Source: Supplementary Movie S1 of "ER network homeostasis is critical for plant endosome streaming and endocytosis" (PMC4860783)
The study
The authors use live-cell imaging and electron microscopy to examine how the endoplasmic reticulum (ER) and endosomes are arranged relative to each other in plant cells, and test whether ER organisation matters for endosome behaviour and endocytosis.

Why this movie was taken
It is part of the basic description of the ER and endosomes in cells without ER disruption. Tobacco (Nicotiana tabacum) leaf epidermal cells transiently express GFP-HDEL, a marker of the ER lumen (green), and a YFP-tagged Rab endosome marker (presumably the red channel). The Rab is either RabF2a (late endosomes/multivesicular bodies) or RabA1g (post-TGN/early endosomes); neither the caption nor the frames say which. Confocal time-lapse of the cortical region, single merged panel. The printed clock runs from 0.00 to 28.08 s over 50 frames, so about 0.57 s per frame. Scale bar 5 µm.

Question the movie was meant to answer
Where are the labelled endosomes relative to the ER network, and how does this relationship behave over time?

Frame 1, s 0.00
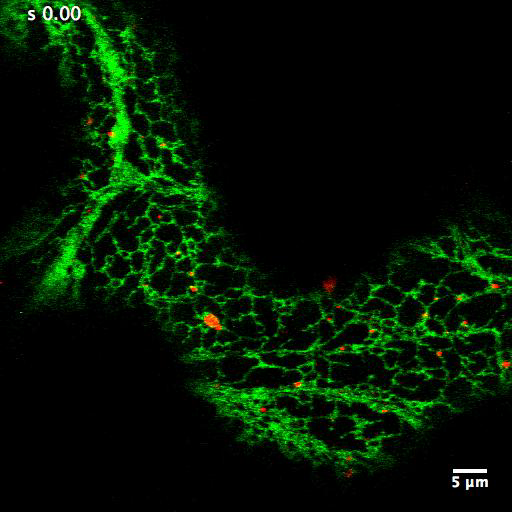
In this leaf epidermal cell, a large vacuole normally presses the cytoplasm into a thin layer beneath the plasma membrane, where the ER and endosomes share little space. GFP-HDEL fills the ER lumen and shows cortical tubules joined at three-way junctions into polygons, most of them a few micrometres across. Thicker tracts, where ER is concentrated, run through this mesh; they are probably streaming strands, which in plant cells follow actin bundles and are driven by myosin. The YFP-Rab marks endosomes, either early/post-TGN or late multivesicular compartments, which sort cargo for recycling or for degradation in the vacuole. The movie asks whether these endosomes keep company with the ER as both move.

At the start, the network is open and continuous, with no sign of collapse into sheets or fragments. About 90% of the clear Rab puncta, under a micrometre across, are centred on ER, against roughly 40% expected if each were displaced 1–3 µm at random, so the overlap exceeds chance even in this dense mesh. Junctions lie so close together that nearness to one implies no preference. One body about 2 µm long is probably a cluster of endosomes, though an autofluorescent plastid is possible. Light microscopy cannot resolve membrane contact, so joint movement over time will be the more telling evidence.

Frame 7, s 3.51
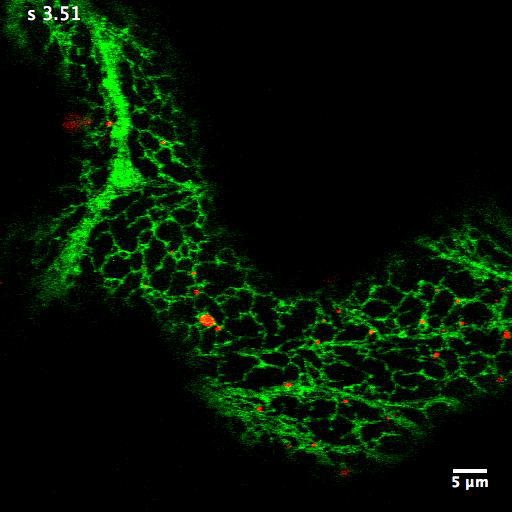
The endosomes already show two kinds of motion. In the polygonal mesh, many stay near the same tubules or junctions, shifting by about 1 µm or less while the surrounding ER flexes. Along the ER tracts others travel several micrometres: one in the lower tract barely moves, then runs at roughly 2–3 µm/s, while another near the lower cell edge travels about 5 µm the same way. This stop-and-go motion fits actin–myosin transport, which moves both organelles in other plant cells, though flow could carry them together.

The ER remodels too: tubules across the broad lobe draw into a more continuous tract, along which one endosome moves about 3–4 µm, and ER accumulates where the thick upper strand forks, probably by streaming. Its network stays connected. The large body now resolves into a rounded body and a smaller punctum, so at least part of its elongation was two neighbours, not one organelle.

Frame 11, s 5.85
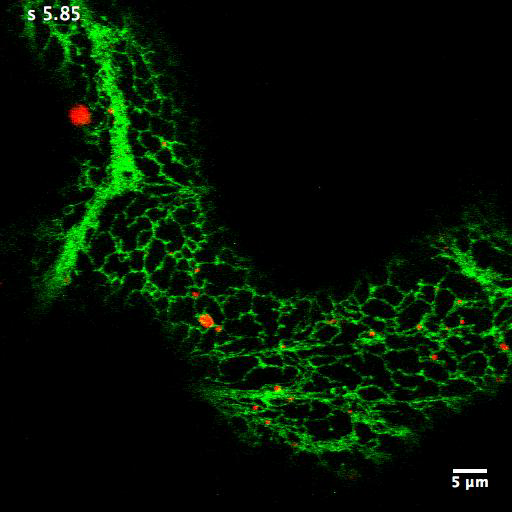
Transport in the lower lobe is selective, which uniform bulk flow would not explain. Three Rab-labelled endosomes run 5–8 µm toward the narrow neck of the cell, averaging roughly 2–3.5 µm/s, all along ER tracts. Yet neighbours in the same region shift under 2 µm or hardly at all. This is consistent with individual endosomes engaging actin–myosin tracks, but flow confined to single strands could carry some of them; in related tobacco cells even inert tracer bodies move passively at about 1 µm/s (PMC4591342).

In the mesh beside these tracts, several endosomes stay with the same tubules or junctions. The large body and its small neighbour also hold together, so joint positioning lasts seconds here.

The ER keeps remodelling: the upper tract of this lobe compacts into a thicker strand, and a small lumen-free gap opens at the fork, perhaps around another organelle.

Beside the thick strand, a 3 µm round body brightens, probably by moving into the focal plane. It is too large for a single ordinary endosome and is more likely an autofluorescent plastid.

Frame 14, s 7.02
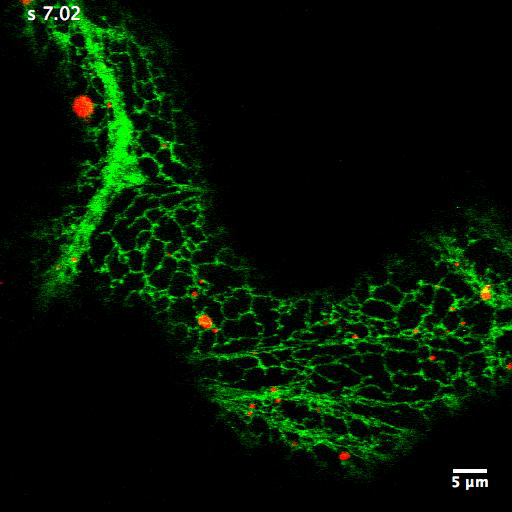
The right-hand ER strand now shows the fastest transport so far. A Rab-positive body about 1.5–2 µm across, probably a cluster of endosomes, enters view and travels some 8 µm along the strand in about 1.2 s. That is roughly 7 µm/s, within the range known for plant myosin XI, although fast streaming could add to it. Only a few micrometres away, endosomes in the mesh move under 1.5 µm, some barely at all, and remain at their tubules. An endosome's neighbourhood, strand or mesh, therefore strongly affects its mobility.

In the lower lobe the ER changes from polygons toward long, roughly parallel tubules within about a second, probably pulled along aligned actin. Endosomes near the neck have slowed, most moving under 3 µm. Another large Rab-positive body brightens at the lower cell edge as it rises into focus.

The gap at the fork has closed, so it was transient. The large body in the central mesh and its small neighbour still stay paired.

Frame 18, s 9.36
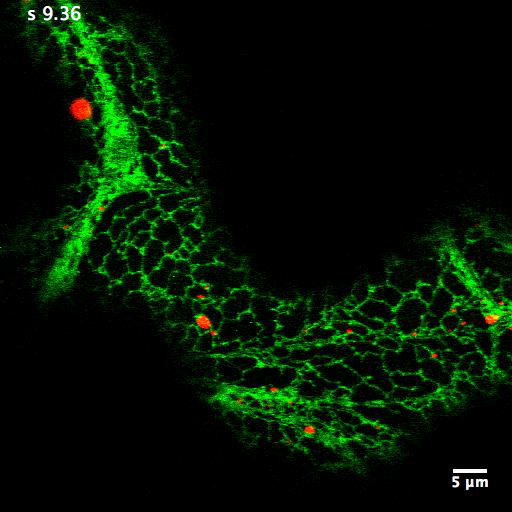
Endosomes keep moving along the ER tracts while those in the mesh hold their places as tubules rearrange around them. One large Rab-positive body at the lower cell edge runs about 6 µm toward the neck at a fairly steady 2–3.5 µm/s, and a punctum on the left branch covers about 8 µm toward the fork. A neighbour there advances, then stalls, and another on the thick strand moves away from the fork, so tract traffic is not one shared current.

The fast cluster on the right-hand strand slows sharply: it advances about 2 µm, pauses for roughly a second where ER tracts meet, then moves on. Smaller puncta pass along the same strand, so the branch point may be where cargo changes actin track, though this is a guess.

In the lower lobe, parallel tubules partly reopen into polygons, so alignment was temporary. Nearby mesh endosomes shift only about 1 µm or less, still beside tubules. ER above the fork broadens to about 5 µm, probably as streaming delivers more membrane.

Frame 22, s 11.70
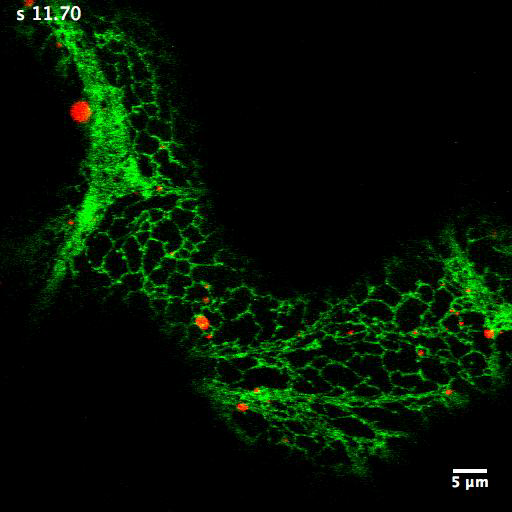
The endosomes can turn from one ER tract onto another. A punctum on the left branch curves around the underside of the fork and out along fine parallel tubules bordering the mesh, covering about 9 µm at roughly 4 µm/s. It probably changes actin tracks, which is stronger support for the earlier branch-point guess. The large Rab-positive body at the lower cell edge accelerates, running about 10 µm toward the neck, while a neighbour moves only about 2–3 µm. The once-fast cluster on the right now creeps about 2 µm, so speed is not a fixed property of an endosome.

Mesh endosomes near the fork and the central pair again shift about 1 µm or less, beside the same tubules.

ER above the fork widens farther up the strand, by about 5 µm, into a dense, sheet-like zone, while the left branch thins; membrane is probably being redistributed by streaming. Lower-lobe tubules realign into a long tract, so alignment recurs.

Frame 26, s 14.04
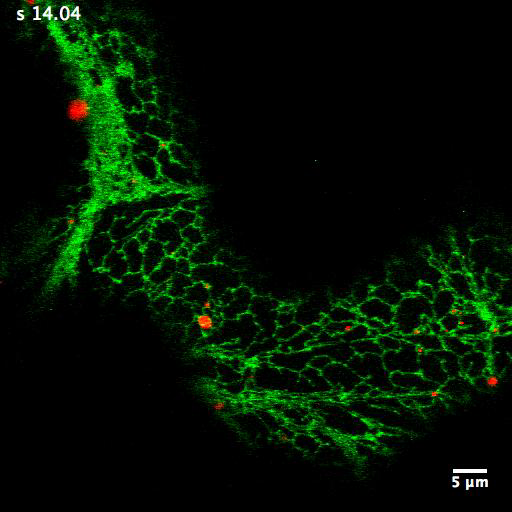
The once-creeping Rab-positive cluster on the right regains speed and leaves the junction of ER tracts by a different route: it runs about 7 µm along a narrow tract toward the lower cell edge at roughly 3 µm/s. This second turn at a junction strengthens the guess that cargo changes actin tracks there. The ER strand it once followed meanwhile loosens into separate tubules, probably as lumen and membrane flow away.

Elsewhere tract traffic slows. The large body at the lower edge covers only about 3 µm, with a pause, and dims as it likely leaves focus. The turning punctum continues about 4 µm outward from the fork, then disappears from view near the cell margin.

Around the fork, ER gathers into a tapered tract reaching that margin, a lumen-free gap opens in the upper strand, and the left branch thickens again. Even so, nearby mesh endosomes hold their junctions. The central body also stays put, but its small neighbour breaks away: it steps more than 1 µm toward the nearby ER tract and then vanishes, probably carried off or out of focus. Two other small endosomes, on the opposite side of the body, keep their places, so the lost pairing was proximity rather than a firm link.

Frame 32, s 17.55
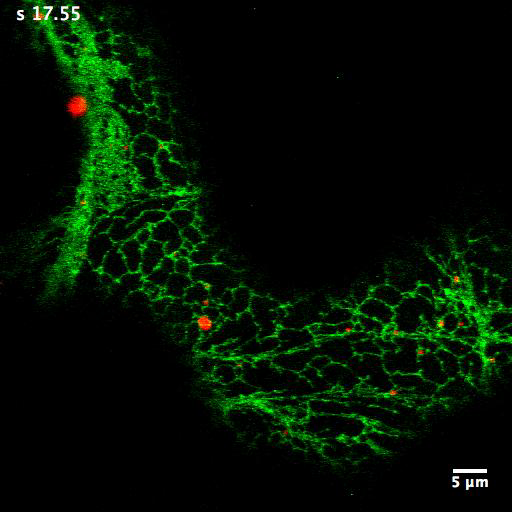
Endosome motion remains stop-and-go. In the lower lobe, one Rab punctum runs about 5 µm along an ER tract toward the neck in just over a second, then creeps only about 1 µm in the next two. At the fork another does the reverse, lingering before it moves 5 µm up the margin of the ER sheet. A left-branch punctum also pauses, then advances 3 µm. These staggered pauses favour individual motor engagement over a shared current, without excluding local flow.

Mesh endosomes barely shift, and below the fork the same ER polygons remain recognisable, so stable ER and immobile endosomes coincide; both may be anchored, or simply lack active actin tracks. The central body rests without its former touching neighbour, while the two small endosomes about 3 and 5 µm behind it, already there earlier, still hold their own tubules.

The strand ER keeps remodelling: the upper gap closes, the sheet near the fork becomes more finely perforated, and its tapered tract thins. On the right, tubules gather into a strand again. The large body at the lower edge and the right-hand cluster have both vanished, probably out of focus.

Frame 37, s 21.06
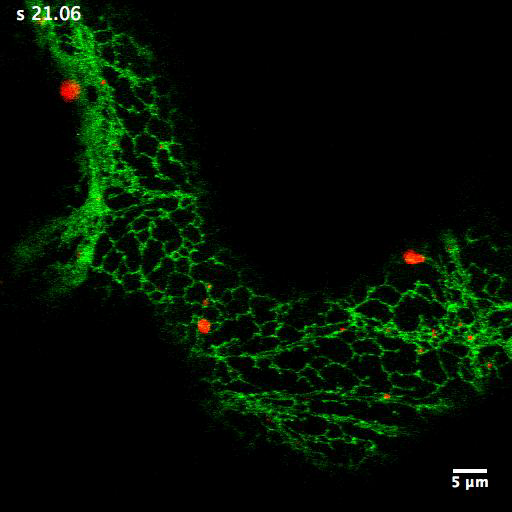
The ER above the fork converts from sheet back toward tubules. Its perforated margin opens into polygons over about 3 s while the remaining strand narrows, probably because membrane is drawn away along it. Along that margin the same Rab punctum continues about 10 µm away from the fork, at roughly 3 µm/s, with no pause now. Yet a neighbouring mesh endosome only a few micrometres off holds its ER junction, so remodelling nearby need not displace it.

On the right-hand strand a punctum, probably the same one throughout, starts slowly, peaks at about 5–6 µm/s and covers some 9 µm down the ER to the junction of tracts. In the lower lobe most others shift 1 µm or less. The central body and the two small endosomes behind it keep their places.

The round, plastid-like body rests, then moves about 2.5 µm along the thick strand; a lumen-free gap beside it travels too, perhaps occupied by another organelle. A new 3 µm body brightens at the cell margin, shifting about 2 µm, probably as it rises into focus.

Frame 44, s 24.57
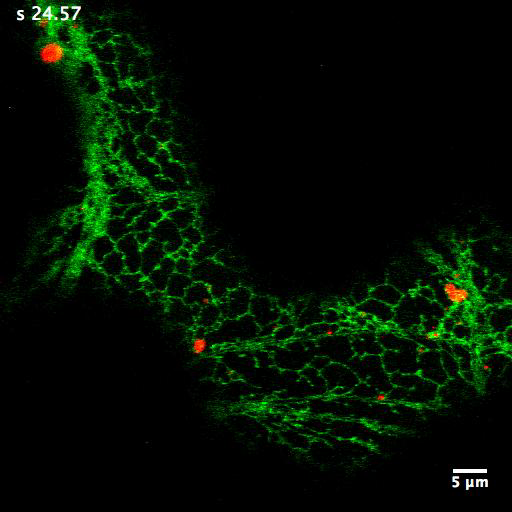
The large Rab-channel body in the central mesh now leaves its long-held place. It creeps steadily about 3 µm along the cell edge, at under 1 µm/s, while the two small endosomes behind it stay at their ER tubules, so bodies that share a neighbourhood can move independently. It ends where tubules have drawn into a dense tract across the lobe, so ER remodelling and its movement may share a cause, perhaps new actin tracks.

The punctum that ran down the right-hand strand turns at the junction onto the crosswise ER tract and covers about 5 µm more, slowing to join other puncta. It is another case of an endosome following one tract onto the next.

The body near the opposite margin barely moves, then runs about 6 µm at 3–4 µm/s and slows on reaching the right-hand ER strand. It becomes lobed as it goes, so it may be an endosome cluster or a deformable plastid.

A left-branch punctum climbs about 6–7 µm to the fork and stalls, while the branch's diffuse ER splits into separate tubules. The plastid-like body moves some 6 µm up the thick strand. Below the fork, the ER polygons keep their layout.

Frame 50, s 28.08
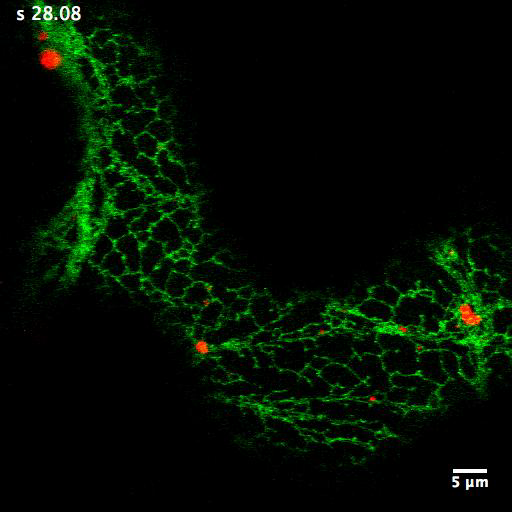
The Rab-labelled bodies alternate again between transport and near rest, mostly without leaving the ER. From a group of puncta near the right-hand junction, two run about 4–5 µm in succession along the tract into the lobe and come to rest side by side, beside a patch where ER becomes dense. An obstacle or local anchoring could explain both stopping there; whether they fuse is not resolved. The large lobed body creeps about 4 µm into the junction at roughly 1 µm/s, well below its earlier speed.

The central body, which had just crept along the cell edge, now hardly moves, so its run was brief. The dense tract beside it partly loosens, consistent with a transient track. The plastid-like body reverses, backing about 2 µm down the strand as a smaller one advances the same way, perhaps carried by local flow.

Near the fork, the thick strand splits from the mesh around an elongated lumen-free gap, yet most ER polygons below persist. Mesh endosomes remain beside their tubules. Over 28 s, ER and endosomes stay closely associated, but this cannot prove physical tethering.

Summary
In this leaf epidermal cell, the cortical ER forms one connected network with two regions: a mesh of polygons, and thicker tracts that probably follow actin bundles driven by myosin. At 0 s most Rab-labelled endosomes already lay on or beside ER. Those in the mesh mostly shifted about 1–2 µm or less over seconds, and one beside the upper strand kept its junction for all 28 s. Those on tracts moved in stop-and-go runs, commonly 2–4 µm/s; one cluster reached roughly 7 µm/s near 7 s, the speed of a single tobacco myosin XI in vitro (PMC3437519), slowed by 9.4 s and left along another tract by 14 s. Neighbours moved and paused independently, which favours individual motor engagement, although flow may contribute: inert tracers in related tobacco cells also drift (PMC4591342). The ER remodelled continually: lower-lobe polygons aligned into parallel tubules and partly reopened (7–9 s), and the thick strand spread into a sheet-like zone (11.7 s), then opened back toward tubules (21 s). Polygons below the fork stayed recognisable to the end. GFP-HDEL dimmed by about a third overall, so only changes of ER shape are read here.

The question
The movie answers this partly. Most labelled endosomes lie on or immediately beside ER tubules and remain ER-associated whether they rest or travel. About 80–90% of clear puncta are centred on ER throughout, against about 40% for positions displaced 1–3 µm at random, so the overlap exceeds chance; junctions are too closely spaced to show a preference for them. The frames at 0.00, 7.02, 11.70 and 28.08 s show this positioning; 11.70 to 28.08 s best shows mesh endosomes keeping their places while nearby ER remodels, and 7.02 to 14.04 s shows transport along tracts. Where the endosome sits, in mesh or tract, goes with its mobility. The movie cannot show membrane contact, tethering or ER control of movement: both organelles are confined to thin cytoplasm and may share actin tracks, and the Rab's identity is unknown.

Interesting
First, stable ER and nearly immobile endosomes coincide, most clearly below and beside the fork (11.70–28.08 s). Across the cell, the less the surrounding ER changed over about 2 s, the slower its endosome moved, a moderate correlation. Shared anchoring to the plasma membrane is possible, as is a simple lack of active actin tracks. I am confident of the coincidence, not the cause. Imaging with VAP27 or NET3C, which mark ER–plasma membrane contacts in other work (PMC6355705), and actin depolymerisation would help separate these.

Second, endosomes turn or pause where ER tracts meet: a cluster and a left-branch punctum (9–14 s), a punctum crossing from the right-hand strand to another tract (about 20–24 s), and a lobed Rab-channel body slowing at that junction by 28.08 s. Cargo may switch actin tracks there. My confidence is moderate, from few events. Lifeact co-imaging and dominant-negative myosin XI tails could test it.

Third, the strand ER spreads into a sheet-like zone and reopens within about 10 s. Changing flow could briefly deliver excess membrane. In tobacco leaves, motor-less myosin XI tails alter how persistent such ER sheets are (PMC4033215). The shape change is clear, but a shift in focus may contribute. Fast z-stacks with a membrane marker, and photoactivated ER protein, could test this.

